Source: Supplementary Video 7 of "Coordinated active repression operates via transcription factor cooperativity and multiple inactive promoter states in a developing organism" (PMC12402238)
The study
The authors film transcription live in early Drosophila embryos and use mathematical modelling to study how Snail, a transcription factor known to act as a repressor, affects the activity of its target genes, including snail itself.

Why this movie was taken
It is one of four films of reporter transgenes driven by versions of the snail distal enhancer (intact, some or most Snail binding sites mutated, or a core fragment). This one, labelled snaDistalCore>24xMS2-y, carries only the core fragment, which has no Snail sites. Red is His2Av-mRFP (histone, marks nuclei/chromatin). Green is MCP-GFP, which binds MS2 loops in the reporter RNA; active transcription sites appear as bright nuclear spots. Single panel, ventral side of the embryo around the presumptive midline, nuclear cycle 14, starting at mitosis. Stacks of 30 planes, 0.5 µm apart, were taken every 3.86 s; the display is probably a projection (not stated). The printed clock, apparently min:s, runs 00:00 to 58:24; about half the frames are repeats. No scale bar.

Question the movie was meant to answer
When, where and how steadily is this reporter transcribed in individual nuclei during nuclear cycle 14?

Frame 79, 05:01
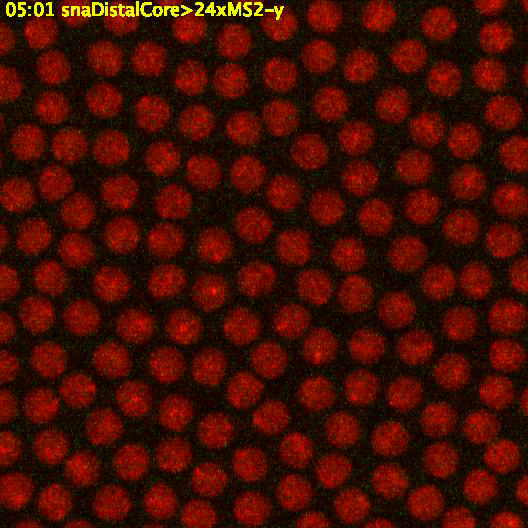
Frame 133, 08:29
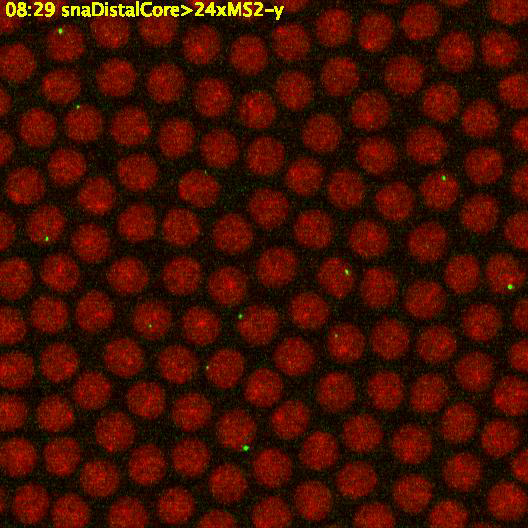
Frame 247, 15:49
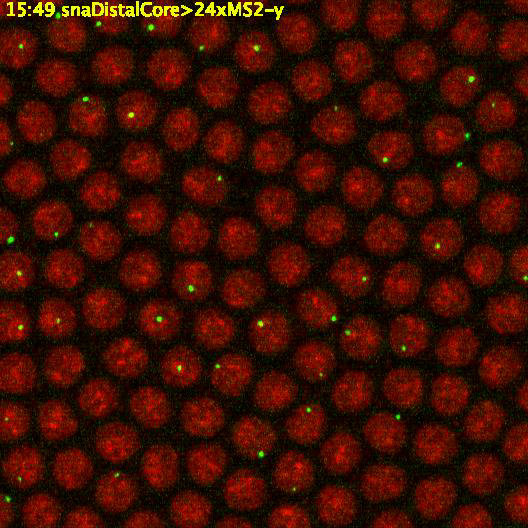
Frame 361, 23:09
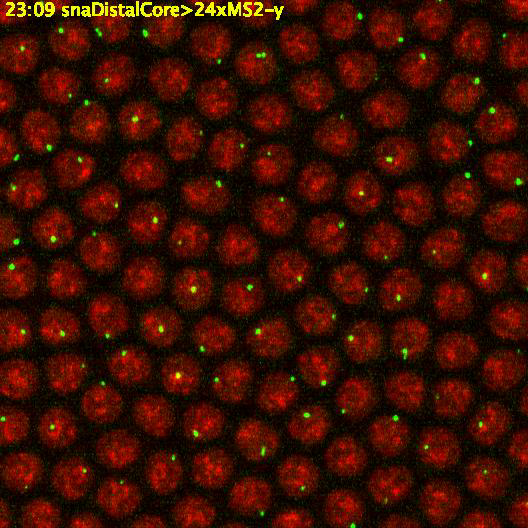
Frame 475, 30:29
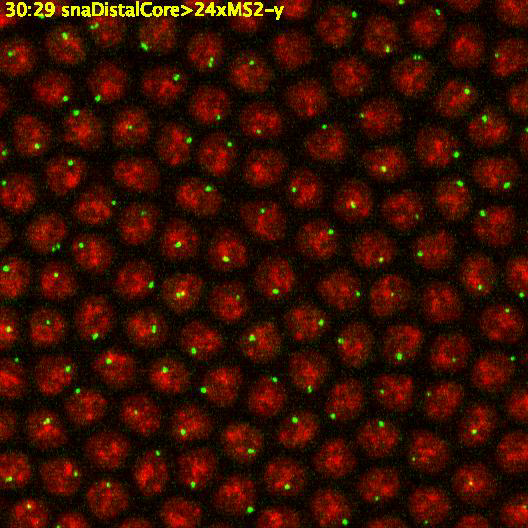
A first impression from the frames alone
Silent loci seem to be recruited at a rate that roughly doubles at about 12-16 min and then stays nearly constant. Seen: active loci rise from about 12 (08:29) to 40 (15:49), 80 (23:09), 100 (30:29) and 110 (37:49) of roughly 120-125 nuclei. Inference: the net chance that a silent locus turns on is then about 4% per min between 08:29 and 15:49, but about 8-9% per min in each of the next three intervals. The slowing gain is therefore mostly depletion of silent loci, while one probabilistic step keeps a constant rate. The step-up roughly coincides with the time His2Av turns blotchy and nuclei stop swelling (about 12 min), so a change in activator level, chromatin or replication may set the higher rate. Counts are net of losses and approximate.

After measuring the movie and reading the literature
Weak snail reporter switches on faster after 16 minutes
In the one fly embryo filmed with this weakened snail enhancer (117 nuclei), each still-silent nucleus had about a 4% chance per minute of switching on until about 16 minutes after division and about 13% per minute afterwards, but this reporter's slow start was already published and the timed step has not been shown to repeat.

What cannot be tested comes first: only one embryo of this genotype was filmed, so the timing has no replicate, and neither activators nor the previous cycle were imaged.

After mitosis, a gene must be switched on again in every nucleus. With the core-only snail enhancer this is slow, and the first reader proposed that the chance of switching on roughly doubles at 12-16 min and then stays constant.

I followed 117 nuclei and timed the first sustained spot in each; 112 switched on by 40 min. The shape is real. Up to about 16 min, 40 nuclei turned on, at about 4% per minute. Afterwards 72 of the remaining 77 did, at about 13% per minute, with no detectable further change. The jump is larger and later than stated: 3.7-fold (CI 2.5-5.4) at 16.2 min (CI 12.6-17.8). Between 12 and 15.8 min there is no rise (4.4%). Few nuclei remain silent after 30 min, so the late plateau is loose. A step beats a linear rise (p=0.005), a single gamma (0 of 200) and a three-step Erlang (1 of 120), and it appears in all four half-fields.

Several results count against a shared timed switch. None of the three companion films rises at 12-16 min, although their enhancers differ. In those films loci activate fast at 6-7 min, before chromatin texture rises at about 9-11 min, so visible chromatin change is not a general gate. The paper's pooled heatmap for this transgene (Fig 5i, 194 nuclei, three embryos) gives, read by eye, 5-10% per minute until about 18 min and roughly 13-20% at 20-24 min: acceleration is seen, the 12-16 min time is not. Supplementary Fig 6F concerns polymerase intervals, not onset.

The slow start is known. Dufourt 2018 reported about 16% active at 10 min and half at about 18 min for a truncated snail shadow enhancer, against 19% and 18.1 min here, with fewer and shorter steps in daughters of active mothers. Against the simplest form of that model, equal steps fit this embryo poorly; a free two-population mixture comes closer. Fourteen sister pairs (rho 0.11, p=0.34) are too few to test memory.

My conclusion: a well-measured rise to a higher, roughly steady activation rate in one embryo, most likely multi-step exit from mitosis with mixed nuclei. A timed, embryo-wide switch is possible but untested.

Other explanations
1) Shared, embryo-wide change near 16 min in activator, chromatin or replication (about 25%). For: step beats linear, gamma and Erlang and appears in all four half-fields. Against: 0 of 3 companion films rise at 12-16 min, though stronger enhancers may not need the gate; pooled Fig 5i changes later. Needs replicate embryos and activator imaging; neither can be run here. 
2) The specific cue of blotchy His2Av (about 8%, part of rival 1). In this film texture rises gradually from about 12-13 min to beyond 25 min; in companions loci are already fast at 6-7 min, before texture rises at about 9-11 min. Not a general gate; still possible for the weak enhancer only. 
3) Dorso-ventral heterogeneity (about 8%). For: weak centre-edge trend (rho 0.26, p=0.005 before correction for choosing the centre) and a less sharp rise in the lower third. Against: the 47 central nuclei alone step at 16.1 min, 4.9 to 18.5%; no neighbour correlation in onset (Moran -0.02, p=0.53). 
4) Chance sharpness of one embryo (about 10%). The feature was noticed in the film used to test it. 
5) Detection artefact: MCP supply, depth, bleaching, saturation (under 5%). Thresholds do not change the rates; the same method finds many spots at 6-9 min in companions.

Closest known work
Nearest: PMC6281682 (Dufourt 2018, opened, passages). Same: truncated snail shadow enhancer driving MS2-yellow, nc14 activation curves, about 16% on at 10 min, t50 about 18 min, staircase (mixed gamma) model, faster daughters of active mothers, Zelda shortening steps. Differs: steps of equal duration, no timed rate change or hazard in the passages read. LEFT AS NEW: the abrupt form and time of the rate change in one embryo, and that a 3-equal-step Erlang fits that embryo less well. 
PMC13120686 (Maillard 2026, opened, passages): first-activation lags for snail and sog alleles with a fixed delay plus mixed Erlang; time-dependent bursting after activation. Different constructs; no step in passages read. 
PMC8897465 (Bellec 2022) and PMC10629816 (snail distal enhancer site mutations): seen in searches only, not opened.

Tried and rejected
Failed runs: a check (lost file) and a check (version error), both rerun. Sister pairing gave few pairs: in a check, 3 and 8; in a check, 9 and 7 with rho 0.11, 0.25, 0.16, -0.20 (all p>0.19, analysed per film, not pooled), so memory is untested, not excluded. A never-activating fraction was estimated at zero in the gamma fit. Neighbour clustering not found. Mixed Erlang disfavoured by bootstrap. Texture as a general gate not supported by companions. Fig 5i was read by eye at low resolution; omitted silent nuclei would inflate late rates, so a 10% correction was tried.

